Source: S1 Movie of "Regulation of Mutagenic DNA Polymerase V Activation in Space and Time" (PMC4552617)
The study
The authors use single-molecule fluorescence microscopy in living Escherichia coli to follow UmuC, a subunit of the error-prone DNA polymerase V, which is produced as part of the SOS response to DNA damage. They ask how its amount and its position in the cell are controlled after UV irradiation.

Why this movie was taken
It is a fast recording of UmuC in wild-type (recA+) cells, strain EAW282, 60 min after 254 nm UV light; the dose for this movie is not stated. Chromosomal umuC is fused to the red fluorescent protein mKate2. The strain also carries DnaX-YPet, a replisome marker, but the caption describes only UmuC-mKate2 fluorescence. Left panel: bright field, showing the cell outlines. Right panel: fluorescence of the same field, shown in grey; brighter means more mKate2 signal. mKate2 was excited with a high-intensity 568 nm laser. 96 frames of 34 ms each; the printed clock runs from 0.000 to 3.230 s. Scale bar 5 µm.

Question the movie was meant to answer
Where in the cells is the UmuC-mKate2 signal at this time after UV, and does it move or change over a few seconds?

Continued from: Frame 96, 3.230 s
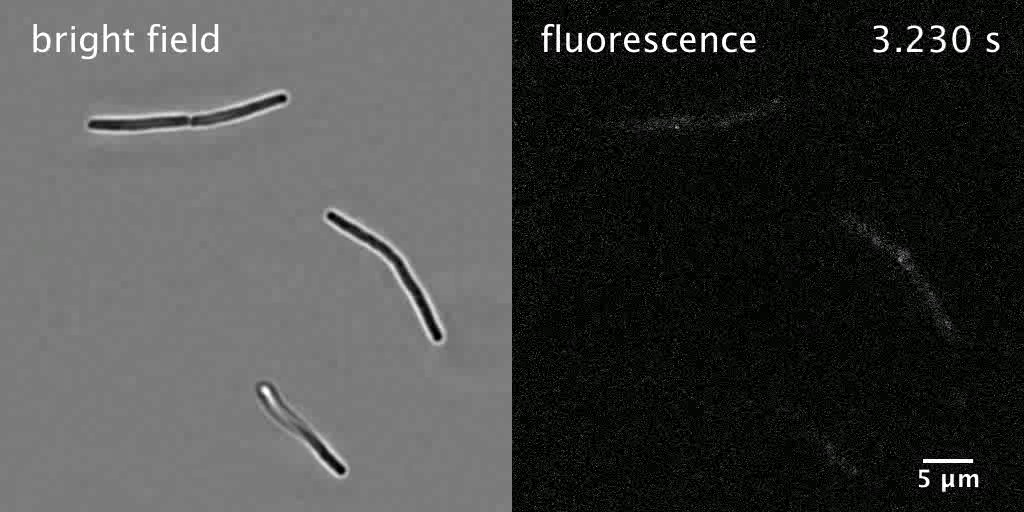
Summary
Stalled replication after UV allows RecA filaments to switch on *umuDC* and promote UmuD cleavage. UmuD′₂C with RecA and ATP then forms mutagenic polymerase V, so cells must limit UmuC's amount and position. One hour after UV, these elongated *E. coli* contain UmuC-mKate2 along their bodies, though some diffuse signal may be autofluorescence. About half fades by 1.2 s and roughly two-thirds by the end, probably by bleaching.

A minority of UmuC is slow. At the curved cell's bend, one focus crosses nearly the whole cell width, 0.9 µm in 0.24 s (0.000 to 0.238 s). At the pair's inner tip, facing the curved cell, foci last about 0.5 s (0.340 to 0.884 s) and 0.65 s (2.516 to 3.162 s), and the curved cell's upper pole holds one from 2.312 s to about 2.754 s. These drift at about 0.2 to 0.4 µm²/s. A mid-body focus in the pair's outer cell instead moves less than 0.1 µm (1.428 to 1.564 s). An upper-arm patch lasts from 1.394 s to about 3.1 s. Abrupt losses suggest one or a few molecules bleaching, blinking or being released.

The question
The movie answers partly. UmuC lies along the cell bodies (0.000 s), with transient foci at mid-body (0.170, 1.224, 1.462, 3.128 s) and poles (1.292, 2.414, 3.026 s). Both its position and visible amount change over seconds: a few foci are nearly fixed, others wander up to about 1 µm, and fluorescence falls, mostly through bleaching.

The wandering foci move about as fast as inner-membrane proteins (0.1 to 0.4 µm²/s) and far more slowly than free cytosolic protein [PMC4276291]. Crowding at the poles slows cytosolic proteins by only 30 to 40% [PMC9374337], too little to explain the cap foci. This agrees with UmuC being held at the membrane before release with UmuD′₂ at about 45 min [PMC6375631], but cannot prove it: these narrow cells show no clear rim, only a nearly level brightness across their width, and the stillest mid-body foci could be on DNA. Released, fast UmuC would blur into the diffuse signal. Without DnaX, replisome binding is untestable.

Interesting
1. UmuC occupies the pair's inner tip again and again from 0.000 to 3.162 s, and both curved-cell ends. Polar membrane could retain it, or the nucleoid could exclude clusters. Confident of recurrence, less of cause. Test: track UmuC with membrane and nucleoid stains, comparing polar and mid-body diffusion.

2. Slow UmuC may come in two kinds: drifting foci, and a nearly motionless one (1.428 to 1.564 s) that could be lesion-bound or firmly anchored. The upper-arm patch, lasting about 1.7 s, may be several molecules at one site. Low to moderate confidence, because the still tracks are short. Test: image DnaX-YPet and RecA simultaneously, with stroboscopic excitation to separate bleaching from release, and compare uncleavable UmuD.

3. The lowest cell is dimmer from the start, and its end with altered bright-field contrast has less than half the signal of the other end. It may have induced SOS less, or be losing its contents through envelope damage; poor focus is another possibility. Confident of the dimness, not its cause. Test: combine an SOS reporter with propidium iodide and z-stacks.

